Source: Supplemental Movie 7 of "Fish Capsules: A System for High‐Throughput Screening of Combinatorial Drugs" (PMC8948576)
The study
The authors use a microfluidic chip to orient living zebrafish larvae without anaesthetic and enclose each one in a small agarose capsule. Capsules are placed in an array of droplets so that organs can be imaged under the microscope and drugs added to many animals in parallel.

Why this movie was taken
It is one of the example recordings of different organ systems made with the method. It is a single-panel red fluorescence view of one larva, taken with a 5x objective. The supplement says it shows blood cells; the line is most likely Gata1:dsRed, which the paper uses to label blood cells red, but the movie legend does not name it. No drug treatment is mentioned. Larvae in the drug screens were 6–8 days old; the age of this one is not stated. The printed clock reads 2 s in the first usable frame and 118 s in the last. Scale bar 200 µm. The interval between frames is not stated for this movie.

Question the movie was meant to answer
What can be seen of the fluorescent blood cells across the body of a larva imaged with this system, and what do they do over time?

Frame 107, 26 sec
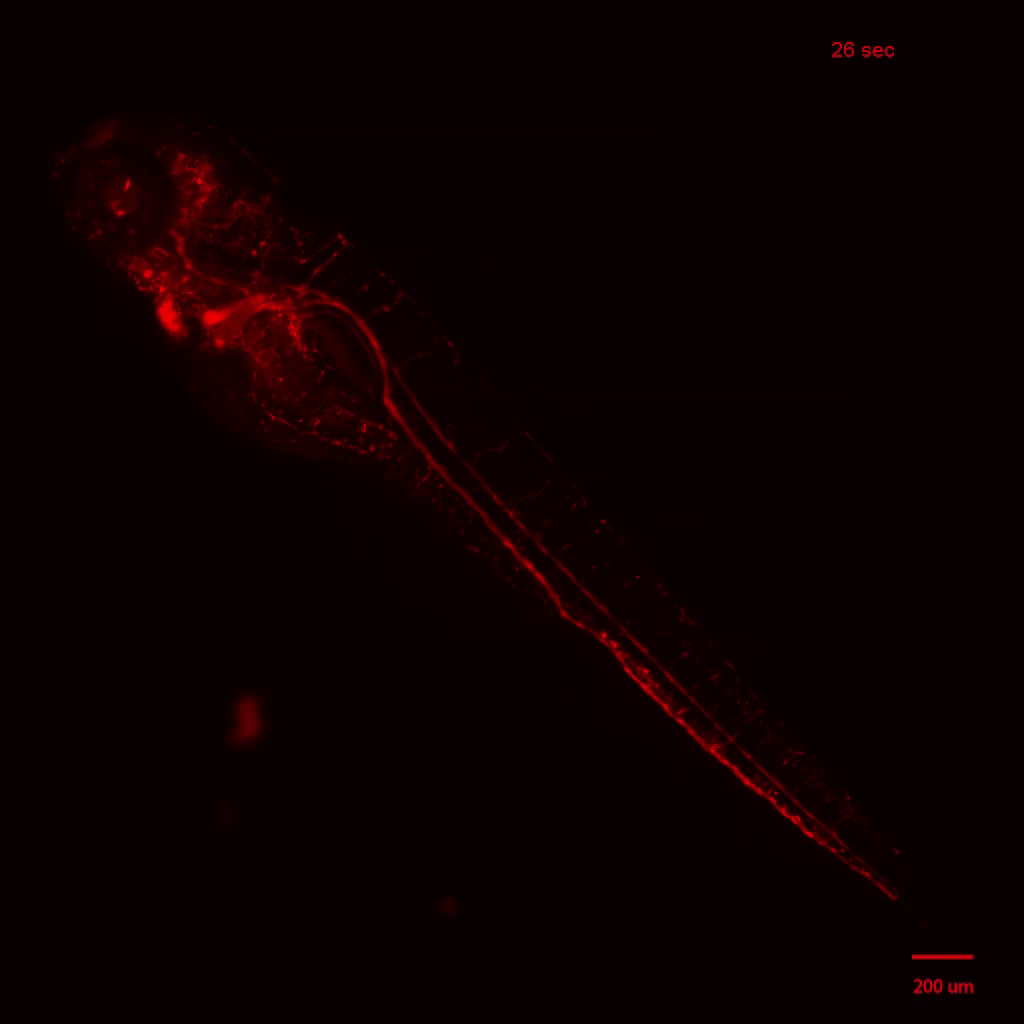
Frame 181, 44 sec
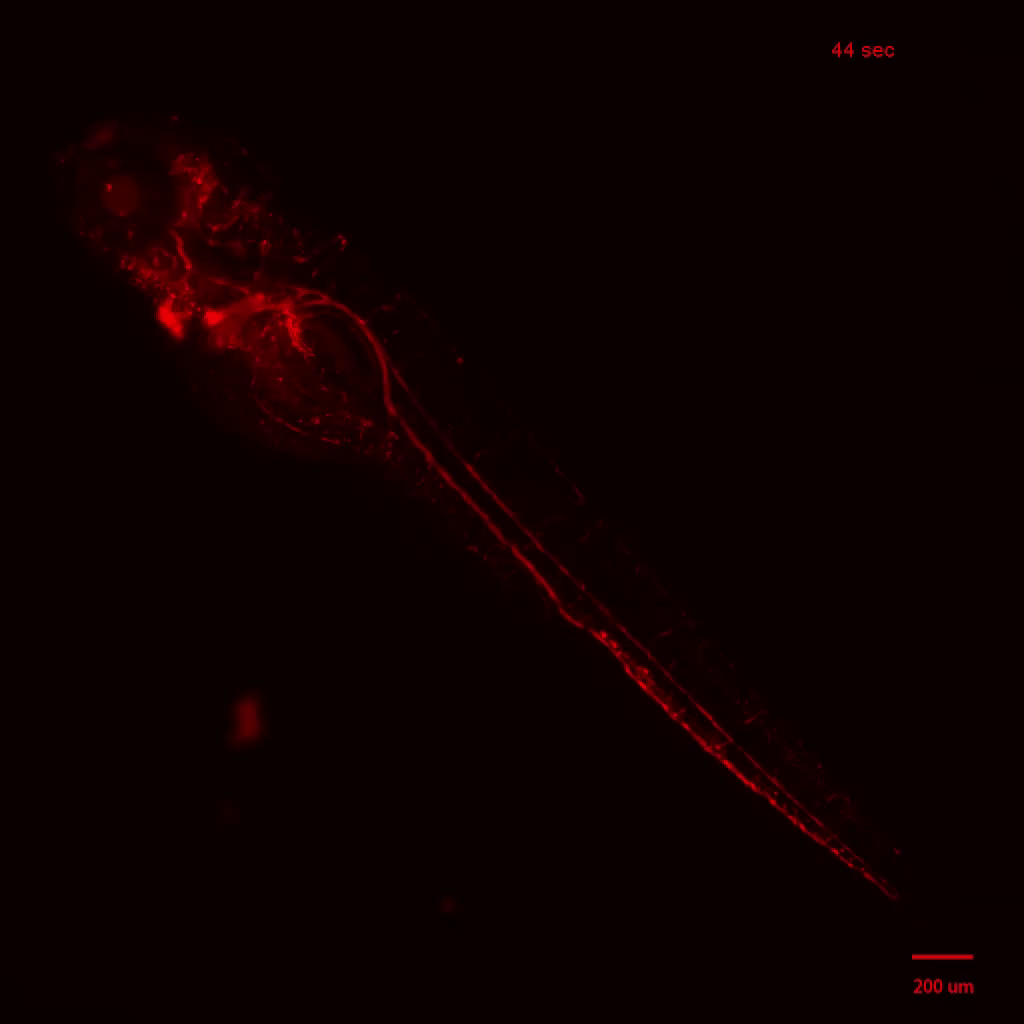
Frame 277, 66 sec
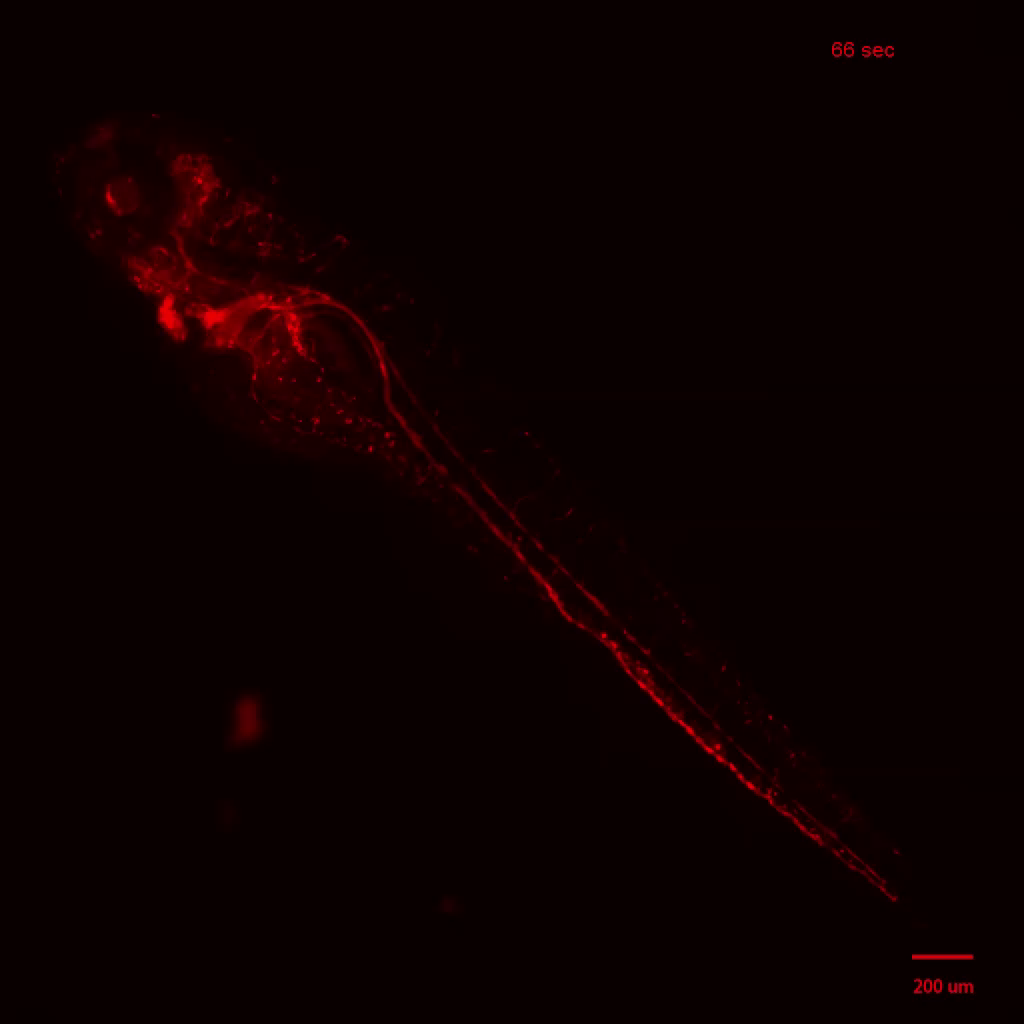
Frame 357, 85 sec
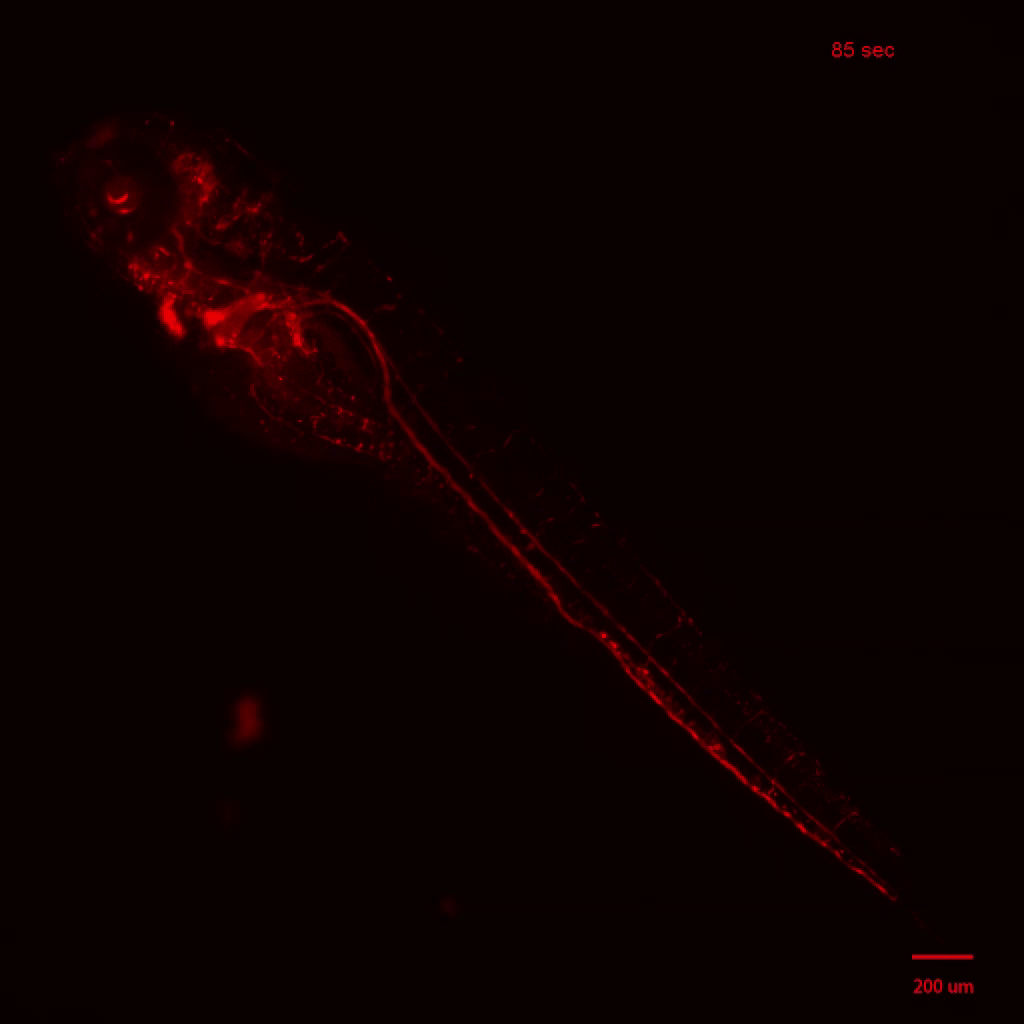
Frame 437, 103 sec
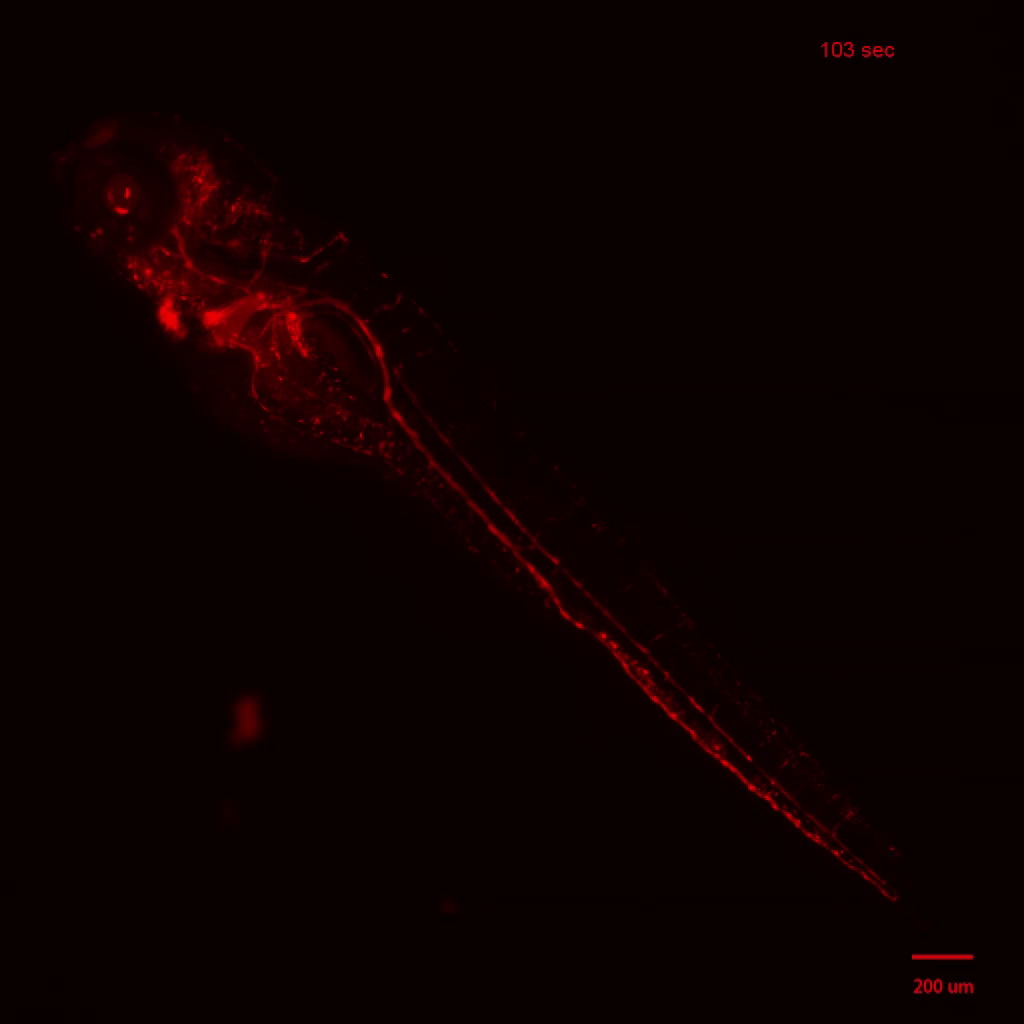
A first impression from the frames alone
The apparent ventricular cycle shortens about twofold, which implies a small drift in heart rate. Frames: in the kymograph the bright ventricular episodes are broad and about 25-35 frames apart early, then narrow and about 15-18 frames apart from roughly frame 270 on. The printed clock advances almost linearly with frame number throughout, which argues against a gross change in sampling. Inference: with separate images about 0.4 s apart, the visible cycle is an alias of the true beat, so this large change could come from only a few percent change in heart rate. It is a slowing if the on-screen order is reversed and a speeding if it is not. Possible causes include recovery from loading, temperature equilibration of the capsule, or a response to continuous excitation light. This matters for a drug-screening platform because baseline heart rate may not be stationary during a two-minute recording.

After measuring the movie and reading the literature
An undersampled fish heart appears to slow slightly
Because this movie takes one picture about every 0.4 seconds, roughly once per heartbeat, one larva's heartbeat shows up as a slow, backward-running cycle, and that cycle's two- to threefold speeding-up most likely means its real heart rate fell by several percent in two minutes, although a drift in the camera's true timing was not tested and could give the same picture.

Untested first: the file holds no proven acquisition times and no full-speed heart recording, so heart rate here is inferred from a stroboscopic display in one larva.

Red blood cells fill the atrium and ventricle alternately, so chamber brightness reads out the beat. After removing repeats the movie has 293 distinct images, steadily seven per twelve frames. The ventricular cycle does shorten: its main frequency is 0.099, 0.186, 0.271 and 0.293 Hz in successive quarters, with the atrium matching. It is a ramp over the first 65-70 s and then roughly a plateau.

A larval heart cannot plausibly beat 6-18 times a minute; one image each 0.4 s strobes it. The first reader left the direction open. Blood flow gives it: on screen the gill vessels peak before the outflow tract, the outflow before the ventricle and the ventricle before the atrium, in three of three time windows. A brightness wave in the aorta also runs towards the heart, but this is significant in only one of three windows and overall, and is undetectable in the last third; an earlier, poorer trace even reversed there. Taken together the order is time-reversed within the beat, so the true rate lies just below 2.5 Hz. On a constant interval the heart slowed by 4% (first against last ten seconds) to 8% (first against last quarter).

The printed clock was offered as evidence of steady sampling. All 293 readings, including 29 rounding oddities, are reproduced by summing 0.1 s steps, and by one other stepping rule I tried. It is thus probably a label computed from image number and cannot be relied on to exclude interval drift or lost images. Phase hops near 18.8, 34-36 and 61.6 s may be cardiac pauses or lost images; the median drift persists without isolated hops. I favour real slowing (about 70%) because a smooth camera drift of this size is unusual; that is inference.

Movie 5, the one other heart movie, shows about 1% over 39 s. In the paper, Fig. S11b shows four undrugged larvae without significant change over 20 min and Fig. S14 slowly wandering traces; neither plots this larva. Tracking heart rate from blood flow and bradycardia in restrained larvae are already known. What remains is a modest, single-animal drift of unknown cause, and a caution that this display movie shows neither beat rate nor beat direction directly.

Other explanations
(1) The real image interval shortened by several percent, or raw frames were lost, with constant heart rate: about 23%. For: the clock is probably computed; hops at 18.8 and 61.6 s could be timing gaps. Against: a smooth drift of this size is unusual in a timed camera (general knowledge); median increments drift without isolated hops. No test available in this file.
(2) Heart speeding up (alias above the sampling rate, about 156-166 beats/min): about 5%. Against: outflow order in 3 of 3 windows and the early aortic wave would run backwards. For: the aortic direction is not resolved late, and the first trace reversed there.
(3) No aliasing, a literal 6-18 beats/min: <1%. Same objection, and implausible rate.
(4) Repeated or re-encoded frames: <1%.
(5) Arrhythmia or pauses explaining all of it: about 2%. Hops exist, but the background drift remains; pauses and timing gaps cannot be told apart.

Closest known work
PMC8948576 (source, opened): minute-scale heart rates of encapsulated larvae; not this movie or a drift within two minutes. PMC2664803 (nearest outside paper, opened, selected passages): heart rate tracked over time from blood flow by short-time Fourier analysis in agarose-mounted, anaesthetised zebrafish embryos; control steady, terfenadine variable. Same kind of measurement, but sampled without aliasing, and drug-driven. PMC5605521 (opened, passages): restrained larvae about 20 days old show bradycardia to light change or shock; stimulus-locked, with habituation. PMC7720908 (search abstract only): temporal aliasing in microscopy. What is left as new: only this single larva's apparent few-percent drift, read through an alias. The literature search was limited and returned many unrelated hits.

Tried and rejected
Frame blending as a cause: apparent blends were compression refreshes. Clock ticks as a test of interval drift: dropped, because the readings match a computed sum. A roughly 13 s rhythm of phase hops seen by eye: not supported by autocorrelation. First aorta trace: opposite slope after 70 s; re-traced, where the late third stays uninformative. Cardinal vein: slope sign differed between halves and whole, not used. The smooth polynomial phase was fitted only after 20 s; earlier values rest on windowed slopes and increments.

